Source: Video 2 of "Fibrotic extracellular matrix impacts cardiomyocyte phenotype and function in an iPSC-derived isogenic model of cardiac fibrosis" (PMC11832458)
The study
The authors differentiate human induced pluripotent stem cells (iPSCs) into cardiac fibroblasts, let these deposit extracellular matrix for 7 days on culture plastic, remove the cells, and use the remaining decellularized matrix (dECM) as a substrate for cardiomyocytes made from the same iPSC line. Control matrix comes from fibroblasts given bFGF; pro-fibrotic matrix from fibroblasts without bFGF.

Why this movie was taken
It is part of the first check of the cultures. Beating clusters of iPSC-cardiomyocytes were enzymatically dissociated at day 20 of differentiation, replated on dECM and inspected two days after seeding. Two videos cover the two matrices; from their order this one is probably the pro-fibrotic dECM, but neither the caption nor the frames say so. The line is probably DF 19-9-7T. Single panel, brightfield, greyscale, no fluorescent marker. Scale bar 200 µm. Frame interval and real duration are not stated.

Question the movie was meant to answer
Are the replated cells attached to this matrix, and do they show any contractile activity?

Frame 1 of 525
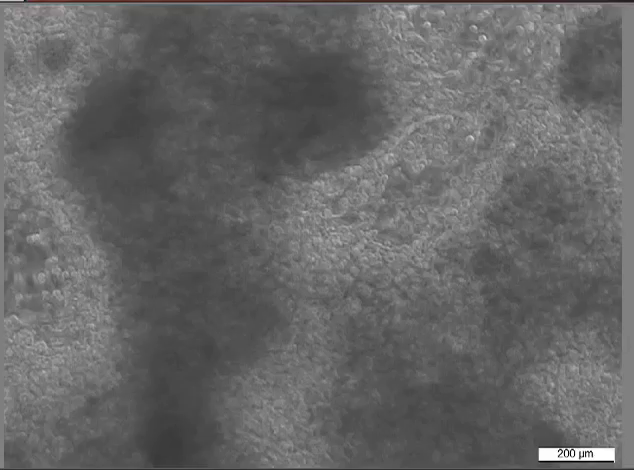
Cardiomyocytes made from human iPSCs have settled at high density on matrix left behind by cardiac fibroblasts, probably the pro-fibrotic version. In such cells generally, integrins grip matrix proteins such as fibronectin and collagen, anchoring the myofibrils. Spontaneous depolarisation opens L-type calcium channels, the calcium rise (partly released from the sarcoplasmic reticulum) frees actin for myosin through troponin, and the sarcomeres shorten. Gap junctions pass the impulse on, so connected cells beat together. Enzymatic dissociation cuts these adhesions and junctions, and two days after seeding the cells must have rebuilt enough of both to hold on and pull. The movie tests whether they have.

The cells now form a nearly continuous, crowded layer, with small, closely packed outlines between broad dark masses several hundred micrometres across. These masses are probably multilayered tissue that blocks more light, either re-aggregated cells or clumps that survived dissociation. A few round, bright cells may be loosely attached or dying. The wide coverage suggests attachment, but holding position during movement would be firmer evidence. The matrix cannot be distinguished beneath the cells, cell identity is unmarked, and a single frame cannot show whether anything is contracting.

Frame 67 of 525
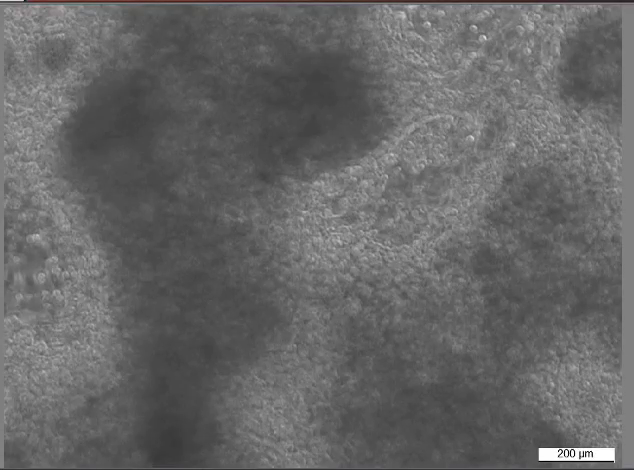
The cell layer stays mechanically quiet at every moment sampled here. The round cells on top, the curved ridge of cells beside the large dense mass and the margins of the thick masses all keep their positions, with no shortening or recoil that stands out from the slight flicker in texture, which is probably video compression.

A beat pulls on neighbouring tissue and then lets it spring back, so these cells may simply be between beats. In other iPSC-cardiomyocyte cultures each contraction takes only a fraction of a second and pauses can last seconds, so a brief twitch could also have been missed. Alternatively, cells still rebuilding myofibrils and junctions after dissociation may not yet be beating, or their shortening may be too small to see at this magnification. The lack of drift fits attachment, but without a pull it does not test how firmly the cells grip the matrix.

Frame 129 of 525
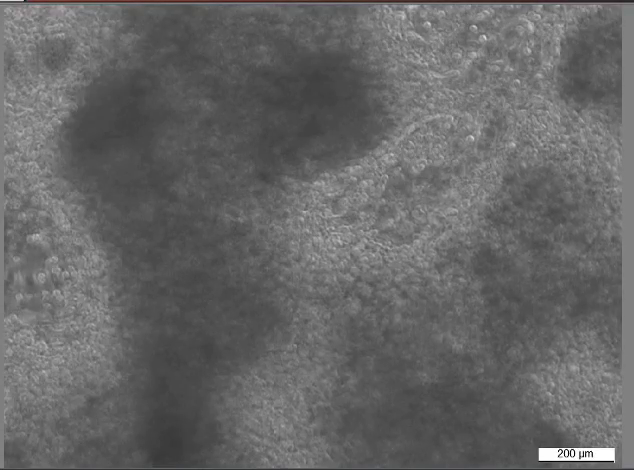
The cells stay mechanically quiet for nearly all of this stretch, then begin to pull in its last two frames. Until frame 127 the ridge and the borders of the thick masses hold position. By frame 129 the edge of the second thick mass, which faces the ridge across the thinner layer, and patches of the dense tissue below it have moved by roughly 1 µm, while most of the large mass has not yet moved.

A slow gradual retraction of the layer would have displaced tissue steadily during the long quiet stretch, so this late, local movement looks more like the start of a beat. If so, the quiet before it was diastole: cells at rest with their calcium low, waiting for a spontaneous depolarisation to open their calcium channels. Motion this small is close to what the compressed video can carry, so its starting place is only suggested. Whether it spreads and recoils will decide between a beat and a disturbance of the dish.

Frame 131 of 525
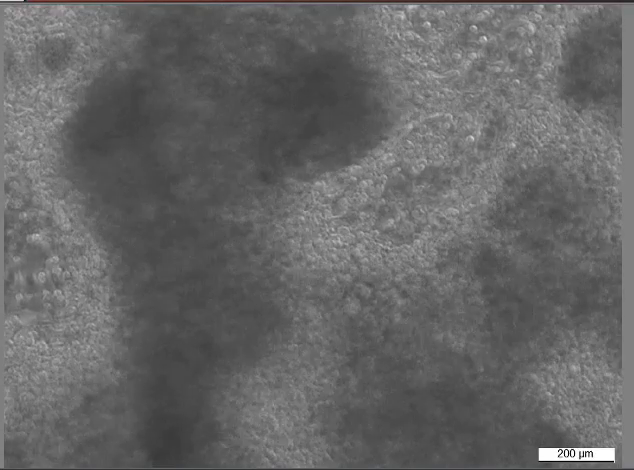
The cells contract together. Within two frames the movement that began at the second thick mass becomes a pull across most of the field. Typical displacement rises from almost nothing to about 2 µm, with 5 µm or more in the most mobile tissue. Both flanks of the large mass draw inward, the ridge is pulled toward it by about 5 µm, and the edge of the second mass moves the opposite way, into its own interior, by about 9 µm. The fine texture blurs because the tissue is moving and the compressed video cannot keep up.

Several places converge at once, which a shifted dish would not produce, so this is active shortening by cardiomyocytes. The most likely chain is an action potential shared through rebuilt gap junctions, calcium release and cross-bridge cycling, although neither voltage nor calcium is shown. Conduction would take only about 8 ms to cross 1.7 mm at the 0.2 m/s measured in paced iPSC-cardiomyocyte sheets (PMC7511828), which fits near-simultaneous shortening.

The pull also loads the tissue's anchorage. The thinner layer between the two masses stretches by almost 14 µm over about 300 µm, and no tear or detachment is visible.

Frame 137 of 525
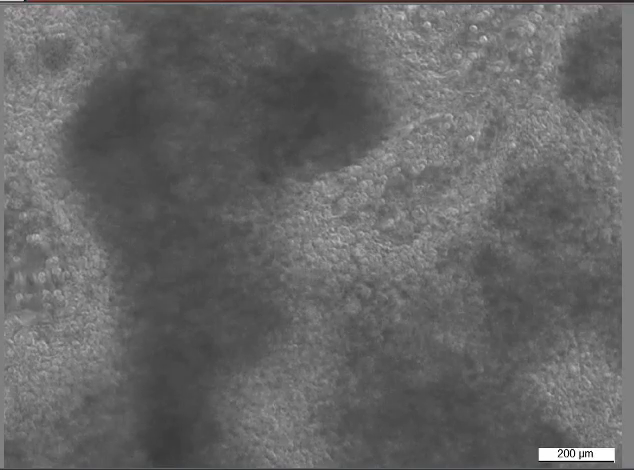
The cells reach the height of their contraction and then begin to relax. Displacement levels off at frames 132–133, about four frames after the first movement, with the ridge held about 5.5 µm toward the large mass and the edge of the second mass almost 10 µm into its own interior. By frame 137 roughly a fifth to a quarter of the typical displacement has been given back.

The plateau is the moment when shortening cells balance the elastic resistance of their neighbours and matrix. Some zones along and within the masses are compressed by several percent while the thinner layer holding the ridge is stretched by up to about 5%, so parts of this sheet pull on tissue that shortens less. The bright round cell beyond the ridge lies between the two opposing pulls and moves less than half a micrometre, so its stillness does not mean the tissue is at rest.

Calcium is then probably being removed from the cytoplasm, releasing cross-bridges and letting the stretched tissue spring back.

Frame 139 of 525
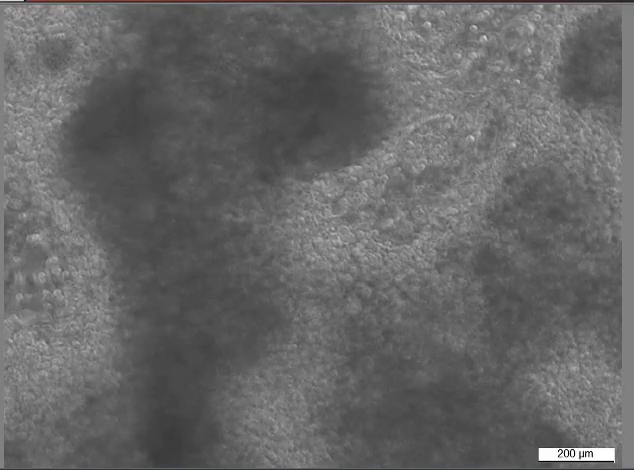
The cells relax quickly. In these two frame steps typical displacement falls by half, from about 1.7 to 0.8 µm. The ridge slides back away from the large mass, the edge of the second mass returns outward, and the stretch of the thinner layer between them drops from about 11 to 4 µm. The movement runs almost exactly opposite to the shortening, which is the recoil expected of a beat. The texture sharpens as the tissue slows.

In other iPSC-cardiomyocyte sheets relaxation has a fast and a slow phase. The fast one is sped up by more oxygen and by β-adrenergic stimulation, which suggests that it depends on SERCA pumping calcium back into the sarcoplasmic reticulum (PMC7511828). A similar process could drive this rapid release, but calcium is not imaged. Elastic energy stored in the stretched layer and matrix probably helps return the cells.

The cells spring back toward their starting places without sliding or peeling, so adhesion to neighbours and probably to the matrix survives the load.

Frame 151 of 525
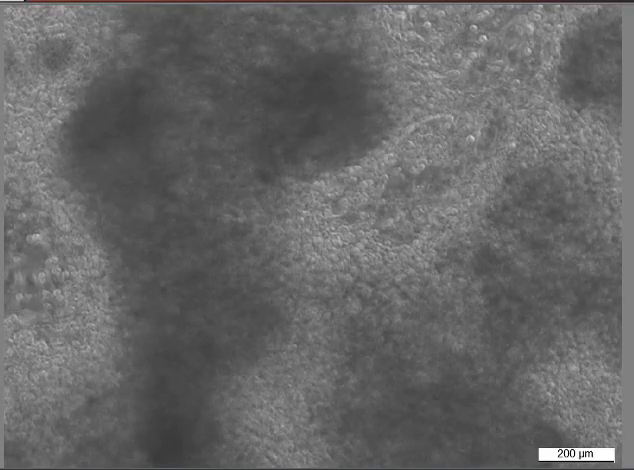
The cells finish relaxing along a slow tail. Typical displacement, already under 1 µm, drifts down to about half a micrometre, still in the recoil direction, and the ridge and mass borders come close to their starting places. The whole contraction lasted about eight frames at half height, roughly 0.27 s if the video runs at 30 frames per second, which is not stated.

The slow phase of relaxation in other iPSC-cardiomyocyte sheets follows repolarisation and may reflect calcium leaving through the sodium-calcium exchanger (PMC7511828). That could explain the tail here. Viscous settling of the tissue could do the same, and lag in the compressed video may exaggerate it.

The remaining offset of about half a micrometre is too small to call a lasting change in the tissue. The near-complete return argues that the sheet is elastically anchored, by its neighbours, the matrix or both.

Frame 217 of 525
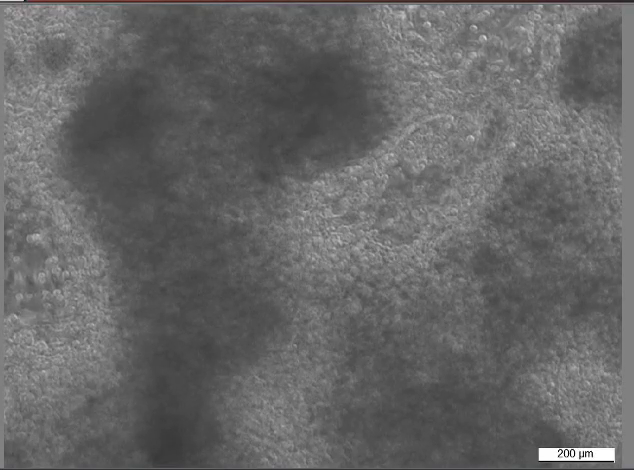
The cells rest between beats. After the contraction and recoil that ended shortly before this stretch, neither the ridge nor the thick masses show any new shared movement, and the only tissue motion is a slow settling of well under a micrometre. Small contrast changes in the patch beside the bright round cell come without displacement.

This is mechanical diastole: calcium is probably low and cross-bridges mostly detached, so the tissue holds its resting shape. The membrane need not be quiet. Most iPSC-cardiomyocytes have little or none of the inward-rectifier potassium current that steadies adult cells (PMC3396384), so they can creep toward threshold between beats, but that drift in voltage is invisible in brightfield.

The quiet is also synchronous. No patch twitches by itself at a detectable size, so either the cells are coupled well enough to wait for one pacemaker site, or any independent firing produces too little movement to see.

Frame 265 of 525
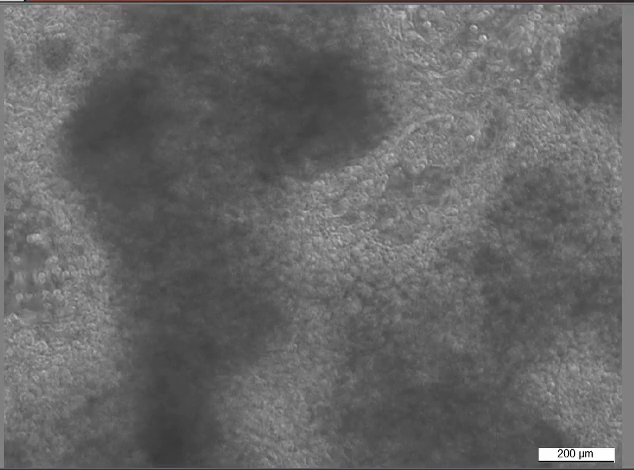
The cells remain at rest until frame 263, and then a second pull begins. In the last two frames the edge of the second thick mass and the dense tissue below it shift by about a micrometre, much as they did at the start of the first beat, while most of the large mass has not yet moved.

This movement starts about 136 frames after the first beat began, roughly 4.5 s at an assumed 30 frames per second. A pacemaker site firing from the same region again would explain why the same tissue moves first. An alternative is that this tissue is simply the easiest to move: in another iPSC-cardiomyocyte sheet one excitation swept across but contraction started at several places (PMC7511828). Early motion close to the limit of the compressed video cannot decide between these.

As the long rest showed no isolated twitches of detectable size, the sheet still seems to act as a unit rather than as many independent beaters.

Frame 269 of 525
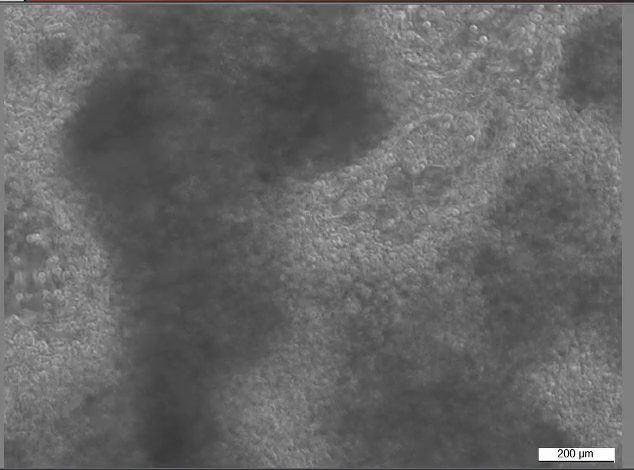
The cells contract a second time. Over these frames typical displacement climbs to about 1.9 µm. The ridge is drawn about 4.5 µm toward the large mass, whose far flank moves inward by 4 µm, and the edge of the second mass moves about 8 µm the other way. The thinner layer between them is stretched by some 12 µm. The ridge's outline fades because it is moving, not because the cells there have simply changed height.

The same places move in the same directions as in the first beat. That repeatability points to a fixed mechanical layout: contractile tissue in and beside the thick masses pulls on the thinner layer each time an excitation arrives. The thinner layer may contain fewer cardiomyocytes, fewer aligned myofibrils or simply less tissue, and unlabelled cells cannot tell these apart.

The rise looks somewhat slower than in the first beat. A less synchronous activation could do this, but a difference of a few frames may also come from compression.

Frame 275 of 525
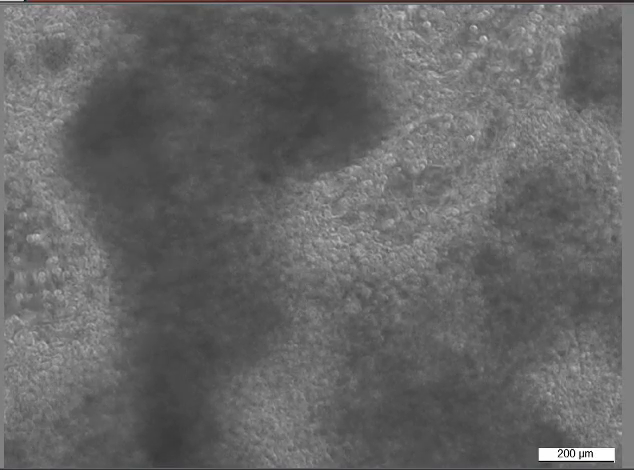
The cells reach the peak of the second contraction near frame 273 and start to relax. Typical displacement tops out at about 2.1 µm, as large as in the first beat, and the ridge and the edge of the second mass reach almost the same positions as before. By frame 275 about a sixth has been released, and the ridge is sliding back from the large mass.

Equal displacement in two beats suggests that a similar number of cells is recruited and that the calcium available for each contraction is similar, although force and calcium are not measured. The bright round cell and the small dark patch beside it barely move, because they lie in the middle of the stretched layer where the opposing pulls roughly balance.

The ridge becomes clearer while it is displaced and slowing, so its sharpness follows tissue speed rather than the presence or absence of shortening.

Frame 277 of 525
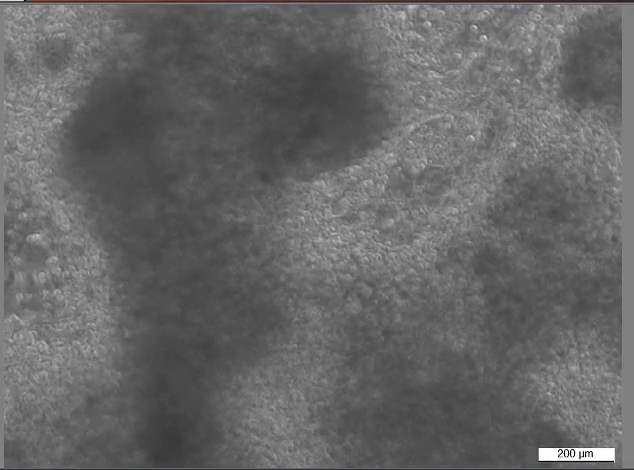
The cells go through the fast part of their second relaxation. In two frame steps typical displacement halves, from about 1.8 to 0.9 µm. The edge of the second mass recoils by more than 4 µm, the ridge returns by more than 2 µm, and the stretch of the thinner layer falls from about 11 to under 5 µm. The direction is almost the exact reverse of shortening.

The thick masses and the thinner layer let go together, which fits one shared excitation ending across the sheet rather than separate groups relaxing at their own times. Rapid calcium uptake and elastic recoil remain the likely drivers, as in the first beat. The large mass softens in the video because fast motion again outruns the compression.

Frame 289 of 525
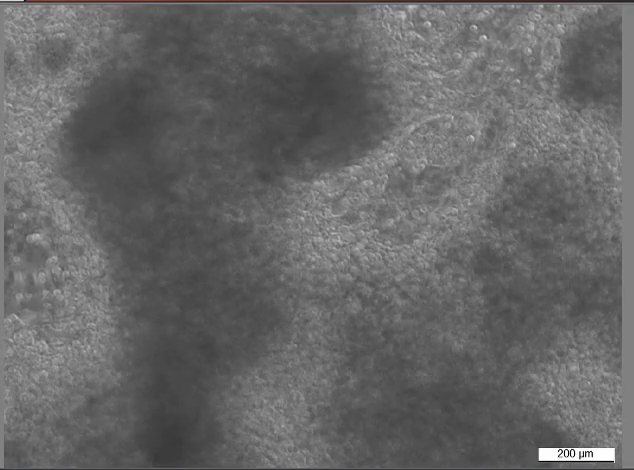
The cells complete the second relaxation with a slow tail like the first. Typical displacement settles from about 0.8 to 0.5 µm in the recoil direction, and the ridge, the flank of the large mass and the edge of the second mass come back close to where they stood before the beat. Fine detail returns as movement stops.

Two complete cycles of shortening and recoil now show that excitation, contraction and relaxation all work in this sheet two days after dissociation. They also show that the attachments, to neighbours and probably to matrix, can carry the load repeatedly, since the tissue returns to place instead of creeping toward the masses. The movie cannot say how much of that restoring force comes from the matrix and how much from cell-cell contacts.

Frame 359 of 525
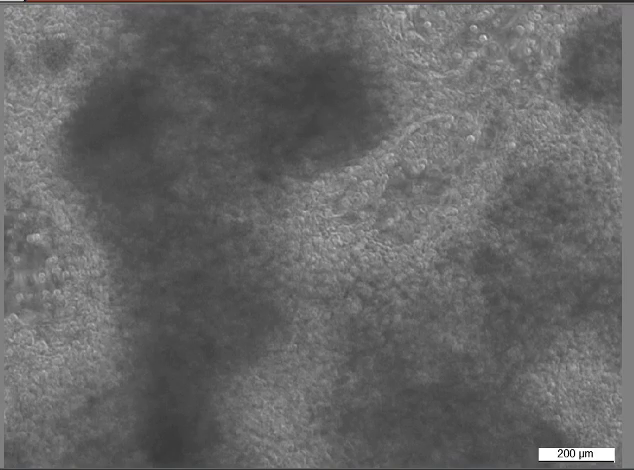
The cells rest after their second beat. The ridge, the thick masses and the thinner layer between them show no shared pull, and the borders keep their relaxed positions. Abrupt sharpening near frame 301 changes the whole image without moving tissue, so it is a refresh of the compressed video rather than a contraction. The fading of the ring-shaped outline below the large mass also comes without displacement.

The pause is the time in which pacemaking cells probably drift back toward threshold while the rest of the sheet waits. No patch contracts by itself, so there is no sign of independent beating of detectable size. The tissue also does not creep toward the masses during rest, which fits an elastic sheet returning to a stable resting length.

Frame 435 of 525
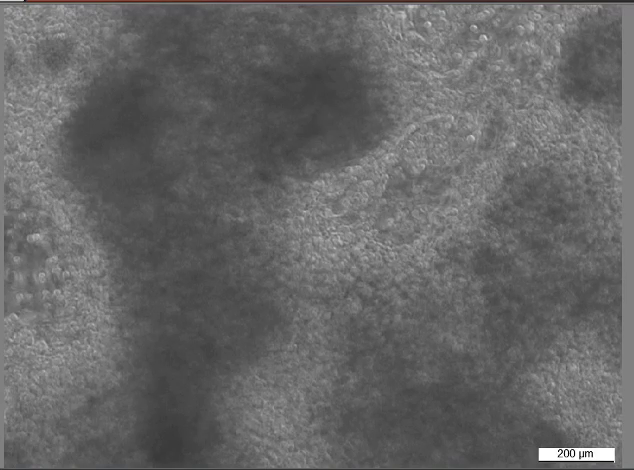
The cells stay at rest, and the next beat is late. If the 136-frame interval between the starts of the first two beats were repeated, a third would have begun near frame 400. Neither the ridge nor the edges of the thick masses move then or in the frames around it, so the rhythm is not regular.

Spontaneous firing in iPSC-cardiomyocytes depends on a small balance of inward and outward currents, and their interval from beat to beat is known to vary (PMC6773847). A pacemaker site that reached threshold late is one explanation. A site that fired without capturing the sheet is another, because weak coupling between a small pacemaker group and a large resting tissue can stop an impulse spreading. Brightfield cannot show a depolarisation that fails to cause shortening.

The earlier beats show that the contractile machinery works, so the pause most likely reflects excitation rather than lost force.

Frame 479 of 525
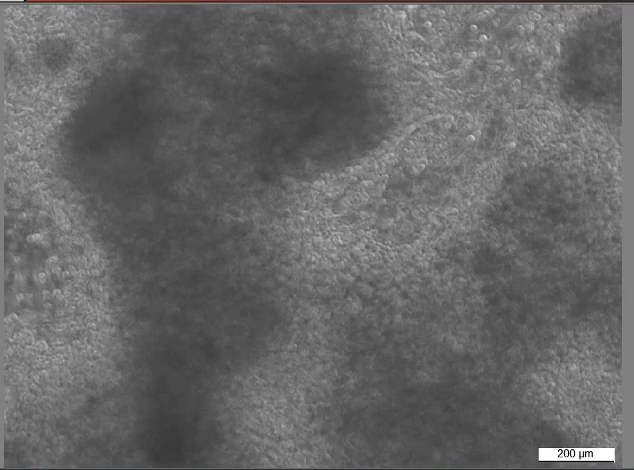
The cells continue their long rest. More than 200 frames after the second beat began, over 7 s at an assumed 30 frames per second, no part of the sheet has shortened again and the borders of the thick masses hold their relaxed positions.

Hidden isometric contraction is unlikely to explain this. The earlier beats drew the ridge and the second mass in opposite directions by several micrometres, so this layer is compliant and uneven enough for a normal contraction to show. A missing excitation fits better than balanced tension.

The lengthening pause could come from cooling if the stage was unheated: in one culture of iPSC-cardiomyocytes the rate fell from 1.31 Hz at 36 °C to 0.49 Hz at 24 °C (PMC10098744). Unsteady immature pacemaking is an equally good guess, and the movie does not report temperature or voltage.

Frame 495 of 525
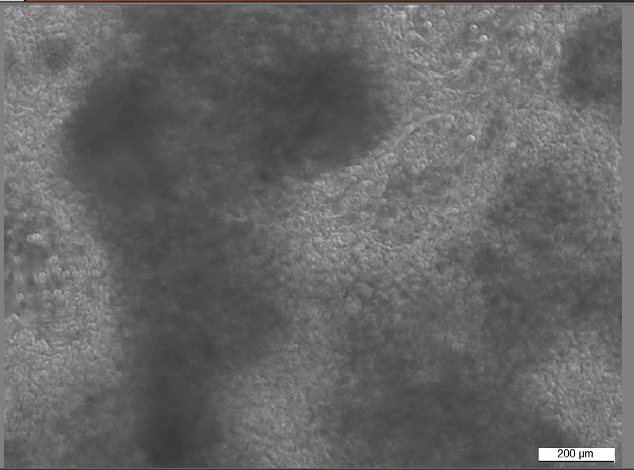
The cells end their long rest and begin a third contraction. Nothing moves until frame 493. At frame 494 tissue starts to shift, and one frame later typical displacement is close to 1 µm, with the far flank of the large mass moving inward by about 2 µm and the edge of the second mass almost 3 µm the opposite way. Detail fades in the large mass as it moves.

The beat starts about 230 frames after the second one did, compared with 136 frames between the first two, so firing is irregular. In this beat the thinner tissue beside the narrow lower part of the large mass moves first and farthest, whereas earlier beats first showed around the second mass. That could mean a different pacemaker site fired this time, which would also help explain the changed interval. The lead is only about one frame in compressed video, so this is a guess that calcium or voltage imaging would have to test.

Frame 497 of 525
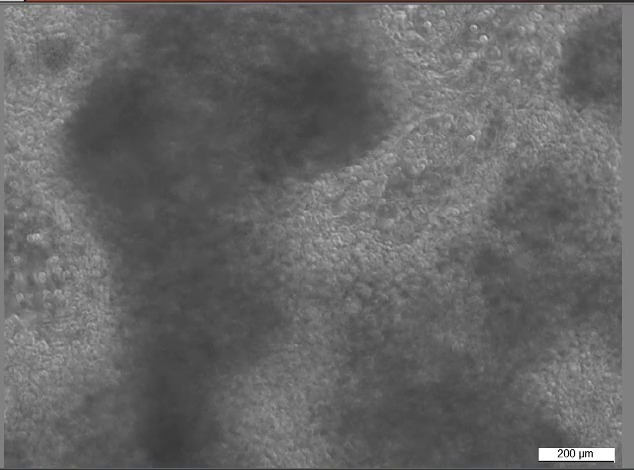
The third contraction continues, with most of its advance in the last frame step. Typical displacement rises to about 1.5 µm, the ridge reaches nearly 4 µm toward the large mass, the edge of the second mass reaches about 7 µm into its own interior, and the thinner layer between them has stretched by almost 11 µm. The blur across the field accompanies this movement.

Shortening spreads to all the regions that moved in earlier beats, so the late excitation captured the whole visible sheet. Its stepwise advance, with a near-stop at frame 496 before the jump, is more likely the video coding than biology, because cross-bridges build force smoothly. The bright cell beyond the ridge still hardly moves, as it sits near the balance point between opposing pulls.

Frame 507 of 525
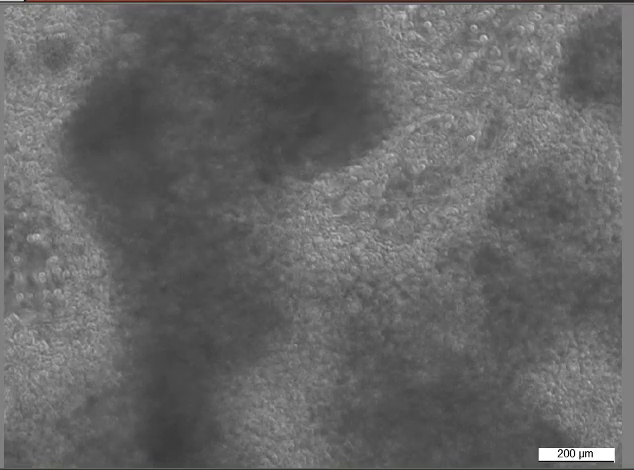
The cells peak and relax for the third time. Displacement reaches its maximum at frame 498, about 2 µm for typical tissue and 9 µm at the edge of the second mass, and has fallen to roughly half by frame 503. By frame 507 the ridge has slid most of the way back and the stretch of the thinner layer has dropped from 14 to about 3 µm.

This beat follows a longer rest than the second, yet moves the tissue no farther. A longer pause can let the sarcoplasmic reticulum release more calcium in mature heart muscle, so a clear increase might have been expected there. Immature stores that contribute little could explain its absence here, but displacement is only an indirect measure of force and three beats are too few to judge.

The repeated recoil again shows that cell contacts and probably matrix adhesions hold under load.

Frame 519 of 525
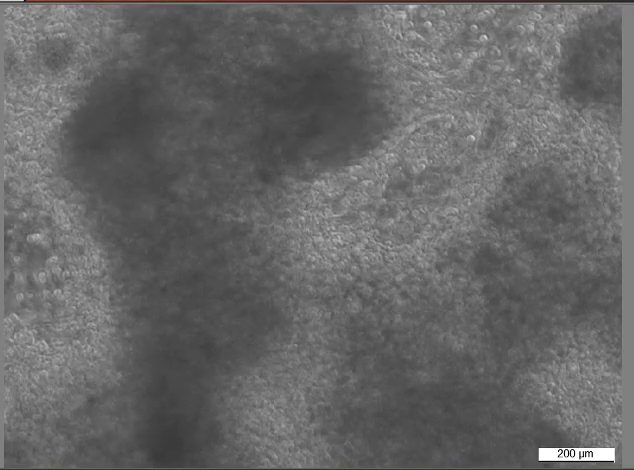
The cells settle into rest after the third beat. Typical displacement creeps down from about 0.7 to 0.6 µm, the ridge and the borders of the thick masses come within about a micrometre of their pre-beat positions, and no further pull appears.

The cultures can therefore do what the experiment asked. Two days after dissociation the sheet has rebuilt enough sarcomeres to shorten visibly and probably enough gap junctions to shorten almost in unison, although passive pulling by a few strong regions could carry some neighbours along. The three beats began about 136 and 230 frames apart, so firing is sparse and irregular, perhaps from immature pacemaking, incomplete recovery or cooling on the stage.

For attachment, each beat stretched the thinner layer by several percent and let it recoil with no visible tear or detachment. That is stronger evidence than coverage alone, although grip on matrix and grip on neighbours cannot be separated. An effect of this matrix on the rhythm would need a matched comparison with control matrix.

